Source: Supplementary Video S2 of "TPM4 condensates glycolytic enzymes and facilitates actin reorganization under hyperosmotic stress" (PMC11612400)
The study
The authors raise the osmolarity of the medium around cultured human cells with sorbitol and examine how the actin cytoskeleton, the actin-binding protein tropomyosin 4 (TPM4) and glycolytic enzymes respond.

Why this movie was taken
It is a close-up, live two-colour view of a very small region of an MDA-MB-231 cell (human breast cancer line) treated with 100 mM sorbitol. Green is TPM4, expressed as a fusion to the fluorescent protein AcGFP. Magenta is LifeAct, which labels actin filaments (LifeAct-mScarlet in the matching figure experiment). Places where both signals are strong look pale or white. There is one merged panel and no printed clock. The caption gives a span of 40 s; with 44 frames this is roughly 0.9 s per frame if they are evenly spaced, but the interval is not stated. Whether the first frame coincides with sorbitol addition is also not stated. The white bar at lower right is 2 µm. The image is only 61 by 61 pixels, so fine detail is limited.

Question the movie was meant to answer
How does the TPM4 signal behave over tens of seconds in sorbitol, and how does it relate to the actin filaments?

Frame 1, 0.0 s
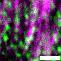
The actin cytoskeleton of this breast cancer cell carries tension and shape through bundled filaments, and tropomyosins help decide what each filament does. In other work, TPM4 dimers polymerise head to tail along the actin groove, stabilising filaments and tuning access for myosin II and cofilin, often in contractile stress fibres. Sorbitol at 100 mM draws water out of the cell within seconds to minutes, which shrinks it and concentrates its cytoplasm. The experiment asks whether TPM4 then stays a filament coat or gathers into separate assemblies, and how these relate to actin.

In this roughly 6 µm field, LifeAct marks roughly parallel actin bundles running along one axis, thickest on one side of the field. TPM4 is already uneven: it overlaps actin in patches along the central bundle, but also forms compact bodies about 0.4–0.5 µm across, several in actin-poor gaps or beside bundles. Their size is close to the optical limit, so true dimensions and contact with thin filaments are uncertain. The bodies could be condensates, short filament-bound clusters or vesicle-associated protein; one frame cannot distinguish these. Nor can it show that sorbitol caused them, since there is no confirmed pre-treatment view. Movement, fusion or exchange over the next seconds would be more informative.

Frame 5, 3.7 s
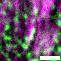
TPM4 is mobile on a scale of seconds, and some of it is gathering along the central actin bundle. One compact body beside the bundle's lower end stretches toward it by about 2 s, and by 3.7 s the two TPM4 signals form a single brighter body there, after closing a gap of roughly half a micrometre. Farther up, two separate TPM4 patches join into a continuous strip along one flank of the LifeAct signal.

Joining and spreading would fit liquid-like assemblies that fuse and wet filaments, but TPM4 extending along the actin groove, or short coated filaments being pulled in, could look the same. At this resolution, overlap is also hard to tell from true fusion. The two brightest bodies away from the bundle change outline yet barely move, suggesting they are tethered or confined. The actin bundles keep their arrangement, so TPM4 is rearranging faster than the scaffold.

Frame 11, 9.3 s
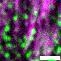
TPM4 on the central actin bundle is now beading rather than spreading further. The strip stays continuous until about 6 s, then thins in the middle and resolves into two beads, still linked at 9.3 s with roughly three quarters of the peak signal between them. The earlier joining was therefore partly reversible and not simple progressive coating. On a thin LifeAct-marked filament farther left, an elongated TPM4 patch nearly 1 µm long draws into a spot about 0.5 µm across by 6.5 s and stays compact. Near the lower left, where TPM4 was almost absent at first, two bodies build up by 9.3 s, either by local gathering or by drifting into focus.

Rounding and beading on actin would fit a liquid-like film under surface tension, as reported for TPX2, which coats microtubules and then beads into droplets (PMC10284871). Loss of TPM4 from the middle of the strip, or clusters sliding apart, remains possible. The body by the bundle's lower end stays against the actin, with a thin TPM4 arm up its flank. The LifeAct bundle persists as its TPM4 beads up, so gross filament breakage is an unlikely cause.

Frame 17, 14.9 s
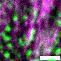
TPM4 on the central actin bundle has reversed its beading. The two beads spread toward each other, are linked more strongly by about 12 s, and by 14–15 s form one fairly even rod a little over 1 µm long, aligned with the LifeAct bundle and lying along its flank. The strip therefore fluctuates between beaded and continuous within seconds. A free droplet would tend to round up, so the elongated form would fit guidance by actin, either as a wetting liquid layer or as TPM4 bound along filaments.

The body by the bundle's lower end repeatedly shows a faint TPM4 bridge to the bundle, then becomes dimmer and more diffuse by 14–15 s. It may be passing protein to the rod, dispersing or leaving focus. Most bodies in actin-poor areas stay compact and nearly in place, but one at the left lengthens into an arc of 1.0–1.2 µm from about 12 s, after being briefly linked by dim TPM4 to the body above it at 9–11 s. LifeAct is low there, so elongation alone does not show contact with a resolvable actin bundle.

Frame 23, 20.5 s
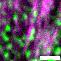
TPM4 on the central actin bundle draws in from its lower end while its bright core persists. At 14.9 s a dimmer tail still runs down the bundle, near where the neighbouring body had bridged to it; by 17.7 s it has faded, shortening the strip from about 1.7 to 1.3 µm while the upper end stays put. LifeAct still marks the bundle there, so the retreat is not simple loss of the filaments. The core stays about 1.1–1.2 µm long and aligned with actin, with a shallow waist close to the noise, which fits TPM4 pinned as a wetting layer or bound along filaments. It sits about 0.2 µm beside the LifeAct ridge, whereas a TPM4 patch farther up coincides with its ridge to within 0.1 µm, so the flanking position is probably real rather than a channel offset.

The body beside the bundle's lower end remains a dim, oblique smear. The rod does not visibly grow, but its display is near saturation, so brightness cannot show whether the smear feeds it; dispersal or defocus is at least as likely. Away from the bundle, most TPM4 bodies persist in place, and the left-hand one keeps its oblique, roughly 1 µm form, so elongation is not exclusive to the bundle.

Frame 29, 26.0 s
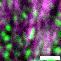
TPM4 on the central actin bundle settles into a single body while some weaker clusters dim. The rod still shows two lobes at 21.4 s, with a waist about 15% below them; the waist fills by 22–24 s and does not return by 26 s, leaving one smooth body about 1.1 µm long. Completed joining of the two lobes would fit liquid-like coalescence along the bundle, although clusters sliding into overlap could look the same. The oblique smear near the bundle's lower end fades between about 23 and 26 s to a dim patch that never quite vanishes, and a small body farther up, next to a thin LifeAct-marked filament, dims at about 24 s. The rod is too near display saturation to show whether it gains that TPM4. Dispersal or drift out of focus could each explain the fading; bleaching alone should have dimmed the neighbouring bodies too.

The elongated body at the left now looks like two touching spots, already hinted at by 21–22 s, so it may be two closely spaced assemblies. They stay in contact without merging into one round body, which argues against rapid liquid fusion here, although tethering or a gap too small to resolve could also keep them apart.

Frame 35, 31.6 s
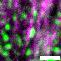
TPM4 beside the central actin bundle is rounding up while the actin scaffold holds. The single body shortens from about 1.1 to 1.0 µm and widens from about 0.4 to 0.5 µm by 31.6 s, its lower end drawing in while the upper end stays put. Its outlined area barely changes, so this looks more like reshaping than loss, as expected of a liquid-like body partly held by actin; contraction of a filament-bound cluster would be an alternative.

The touching pair at the left loses its separate upper spot between 27 and 28 s, leaving a single oval body. My last note took their separation as evidence against rapid fusion; that was premature. Coalescence over a second or two would fit, but the upper spot dims as the boundary disappears, so dispersal or defocus could also leave one body. The survivor stays oblique with a faint tail, perhaps tethered or following a filament too thin to resolve.

The lower-left pair is linked by dim TPM4 from about 28 to 31 s but begins to part again by 31.6 s, so contact does not always end in merger. The oblique smear near the bundle's lower end strengthens again by 29–30 s as a streak roughly 1 µm long; it either re-gathered TPM4 or drifted back into focus.

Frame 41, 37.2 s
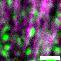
The left-hand TPM4 body now relaxes into a round shape: oblique at 31.6 s, it is compact by about 33.5 s and stays nearly round to 37.2 s. My last note took its failure to round up as a possible sign of tethering, which was premature. Merging followed by rounding within a few seconds fits a liquid-like assembly, although loss or defocus of its dim upper end would look similar at this resolution.

The TPM4 body just above it weakens from about 33.5 s into a faint oblique patch. A thin bridge joins the two at 32.6 s, but the round body does not grow more than its neighbours brighten, so transfer is unproven; dispersal or drift out of focus remains possible. The lower-left pair separates clearly at 33–35 s, then comes back into contact by about 36–37 s without merging.

Beside the central LifeAct bundle, TPM4 shortens a little further, to roughly 0.9 µm, but stays about 1.6 times as long as wide. It is therefore also relaxing toward a compact shape, only less completely than the left-hand body, which fits partial pinning by actin but does not prove it.

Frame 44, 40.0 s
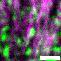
TPM4 assemblies are still joining and changing shape as the movie ends. The lower-left pair, only touching at 37.2 s, loses its boundary by 38.1 s and becomes one oval body about 1.1 µm long that stays single through 40 s. Both partners were bright, and their summed signal stays nearly constant across the change, so this is the clearest merger-like event here and not simply one partner fading. It fits liquid-like coalescence. The outline shortens from about 1.3 µm and widens, but it has not become round, and two clusters sliding into overlap could look similar.

The left-hand round body looks oblong in the last frame, as TPM4 just above it strengthens slightly; one frame is too little to call renewed stretching or joining. On the upper part of the central bundle, the TPM4 patch lies oblique to the LifeAct ridge, tilted by roughly 15–30°, with its lower part about 0.3 µm to the side facing the thicker neighbouring bundle. Actin filaments therefore do not set its long axis as closely as they did that of the earlier rod.

The central TPM4 body still flanks its bundle at about 0.9–1.0 µm long. Over 40 s, TPM4 remodels within seconds on a more persistent actin scaffold; without an untreated view, sorbitol's role remains unproven here.

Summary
In other work, TPM4 coats actin filaments and tunes which proteins reach them, while sorbitol draws out water and concentrates the cytoplasm. Here TPM4 is already uneven at 0 s: patches overlap the central actin bundle, and compact bodies sit in actin-poor gaps. Along that bundle, TPM4 joins into a strip (by 3.7 s), beads (6.5–11 s) and becomes an aligned rod (by 14–15 s). The rod loses its dim lower tail by 17.7 s and its last clear waist by 22–24 s, then shortens from about 1.1 to 0.9 µm and widens (26–37 s), ending as a compact body on the bundle's flank. Elsewhere, TPM4 bodies appear, stretch, fade and strengthen again, and some join: a left-hand pair becomes one body at 27–29 s and rounds by 33.5 s, and a brighter lower-left pair merges at 37–38 s. The main LifeAct bundles keep their arrangement, with modest local changes. TPM4 therefore rearranges within seconds on a more stable scaffold, probably as liquid-like assemblies partly held by actin, although filament-bound clusters remain possible.

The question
The movie answers this partly. TPM4 forms discrete, changeable assemblies over tens of seconds, some beside actin bundles and others without resolvable LifeAct signal. The central assembly is the best evidence for an actin relationship: patchy overlap at 0 s, an aligned rod at 20.5 s and a compact body about 0.2 µm beside the LifeAct ridge at 31.6 and 40 s. The lower-left bodies, separate at 20.5 s, touching at 37.2 s and single by 38.1 s with nearly unchanged summed signal, are the best evidence for coalescence. An earlier contact between them at 28–31 s came apart, so contact alone is not fusion. Resolution, focus and display saturation leave fusion, wetting and direct filament binding unproven. This movie has no pre-treatment view. In the paper's Supplementary Video S1, also in 100 mM sorbitol, TPM4 starts diffuse and along actin, gathers into bodies within about 10 s, and the bodies then become fewer and larger. That fits sorbitol-triggered assembly, but both channels brighten together there and no untreated control is shown, so cause is not established.

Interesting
1. TPM4 spread over roughly 2 µm of the central bundle at 0 s compacts to one body about 0.9 µm long by 40 s, and on the left side of the field its overlap with LifeAct falls (correlation about 0.35 early, 0.10 late). TPM4 may be shifting from filament coating to bundle-attached assemblies. Confidence is moderate for the compaction, low for the mechanism. Super-resolution imaging plus an actin-binding TPM4 mutant would test it.

2. One TPM4 body below the central bundle stays within about 0.2 µm of its place for most of the movie while others merge or fade. It may be anchored to a thin filament, adhesion or membrane. Confidence is high for its persistence, low for anchoring. Adhesion and membrane markers, particle tracking and low-dose latrunculin would help.

3. Several bright TPM4 bodies lack clear LifeAct signal. They may contain little F-actin, or TPM4 may hinder LifeAct binding. Confidence is moderate for the mismatch, low for its cause. Phalloidin staining or tagged actin would separate these, and photobleaching recovery would show whether TPM4 exchanges.

